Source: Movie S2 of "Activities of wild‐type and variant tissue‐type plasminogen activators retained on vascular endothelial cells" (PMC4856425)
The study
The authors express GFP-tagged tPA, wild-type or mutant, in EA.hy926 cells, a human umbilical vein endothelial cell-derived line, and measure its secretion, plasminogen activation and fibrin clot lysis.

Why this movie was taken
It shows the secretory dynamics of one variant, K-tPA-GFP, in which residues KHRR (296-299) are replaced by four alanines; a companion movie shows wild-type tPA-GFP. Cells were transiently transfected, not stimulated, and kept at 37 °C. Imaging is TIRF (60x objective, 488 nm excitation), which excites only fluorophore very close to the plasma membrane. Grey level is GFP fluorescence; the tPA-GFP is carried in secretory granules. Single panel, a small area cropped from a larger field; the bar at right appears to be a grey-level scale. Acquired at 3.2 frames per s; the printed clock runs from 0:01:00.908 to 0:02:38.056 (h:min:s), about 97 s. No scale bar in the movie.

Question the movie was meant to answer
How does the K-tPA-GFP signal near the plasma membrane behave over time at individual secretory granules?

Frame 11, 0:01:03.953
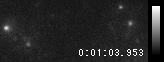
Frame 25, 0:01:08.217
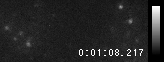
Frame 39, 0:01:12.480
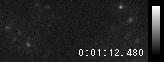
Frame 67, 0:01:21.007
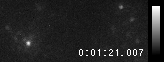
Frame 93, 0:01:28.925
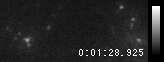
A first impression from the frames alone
The variant may leave faster than wild-type tPA, the opposite of what loss of PAI-1 contact alone predicts. Frames: cores here fall to about 25-40% of peak after four seconds. The summary records that abrupt brightenings in the wild-type movie kept a median of about two thirds. Knowledge: KHRR 296-299 is a PAI-1 contact site, and PAI-1 is reported to speed tPA departure by complex formation, so weaker binding should prolong retention. Inference: the basic patch may itself help tPA stick to membrane, heparan-like or luminal partners, or PAI-1 may not limit the rate in unstimulated EA.hy926 cells within seconds. The comparison uses one field of each and unequal event criteria.

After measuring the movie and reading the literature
Mutant clot-dissolving enzyme leaves its release sites faster
After a granule opens, a tPA mutant lacking a positively charged patch fades from the site faster than normal tPA, although its weaker grip on the inhibitor PAI-1 predicts the opposite; the source paper already measures this and says so.

When a granule carrying tPA opens at the surface of an endothelial cell, normal tPA lingers at the site. The first reader suspected that the mutant without the KHRR patch leaves faster, although weaker contact with PAI-1 should hold it longer.

The tests that would prove why cannot be run here: a charge-preserving PAI-1-resistant mutant, PAI-1 manipulation, heparinase and a pore marker. The cause is therefore inferred. The effect is seen. With one detector for both movies, the core fell below 60% of its peak after 4 s in 7 of 9 mutant events and in 0 of 7 wild-type events; medians are 52% and 75% (p=0.003). One mutant event in that count, frame 161, may not be a fusion; dropping it and frame 263 leaves 6 of 7. The difference at 2 s is not significant with all nine (p=0.09). Matched for peak brightness the 4 s gap remains, weakly (7 vs 4 events, p=0.04). Each movie is one cell, so the construct-level claim rests on the paper's granules, not on these events. The reader's 25-40% holds for background-subtracted values or the strongest bursts; half of peak is typical on the raw scale.

Mutant halos are broader from the start. Clear spreading and fading is seen in 3 of 9 mutant events (frames 12, 260, 283); wild-type skirts are narrower and 5 of 7 widen only slightly. This suits escape into fluid, but it also leaves room for a wider fusion pore, or for some wild-type brightenings being arrivals.

The source paper already has the finding. Figure 2B, C plots lower retained ratios for the mutant at 2 and 5 s, 117 wild-type and 132 mutant granules, P<0.001. The Results say the movies show more rapid dispersal. The Discussion says longer retention was expected from impaired PAI-1 interaction, that the result was contrary to expectation, and that tPA binds the membrane by charge. Figures 3 and 5 agree with earlier release: a free form in the medium, and less plasmin generation on the cells. They do not identify the partner, and the mutant still forms much PAI-1 complex.

The nearest paper is the source itself. The only other paper opened, PMC4731420, concerns the structure of the tPA-PAI-1 complex. What is left as new is a small description of halo width from one cell each.

Verdict: real, the reading matches the authors' own, cause untested, low interest as a discovery.

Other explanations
1. Wider or faster fusion pore with K-tPA (about 20%). For: a check cites slow pore expansion by tPA in chromaffin cells, and K halos are broad from the first frame. Against: nothing direct; no pore marker in the movies or paper.

2. Scaling, clipping, bleaching or cell difference as the whole cause (about 3%). For: one cell each, 8-bit, 5 K and 88 wild-type frames with clipped pixels; only 3 unclipped wild-type events, and the peak-matched test is weak (p=0.04). Against: offset test, bleaching over tens of seconds, and the paper's 117 vs 132 granules, whose number of cells is not stated.

3. Wild-type brightenings are arrivals, not fusions (about 4%). For: wild-type skirts are narrow and track the spot, so this movie cannot exclude it. Against: the authors scored granule openings and found the same sign.

4. PAI-1 complex formation speeds K loss (about 3%). For: strong complex band in K medium. Against: weaker contact predicts slower loss.

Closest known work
PMC4856425 (source; opened): same constructs, movies, measure, sign, paradox and preferred explanation. Not in it: a radial halo profile, which is only a minor addition here.
PMC4731420 (opened at search terms only): tPA-PAI-1 crystal structure, said to explain tenecteplase's PAI-1 resistance; nothing on secretion or retention.
The source's ref 2 (heavy-chain-dependent retention, PAI-1 speeds dissociation) is known to me only through the source text; searches did not return it.

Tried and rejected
Against my reading: the 2 s difference is not significant with all 9 halo events (p=0.09), nor at halo thresholds 7 and 9 (p=0.07, 0.06). Background-subtracted 2 s is not significant at thresholds 5, 7 and 9 (p=0.14, 0.17, 0.19). In K, brighter events fade more (rho -0.68, p=0.04); in wild-type the trend is opposite (rho 0.75, p=0.05; partly clipping), so peak brightness matters and the matched sample is only 7 vs 4. My earlier wording that halos spread in K but not in wild-type was too strong: 3 of 9 K widen clearly and 5 of 7 wild-type widen slightly.

Rejected as whole causes: grey offset, clipping, bleaching, repeated frames, unequal event criteria. No independent report of faster release of the KHRR mutant was found.

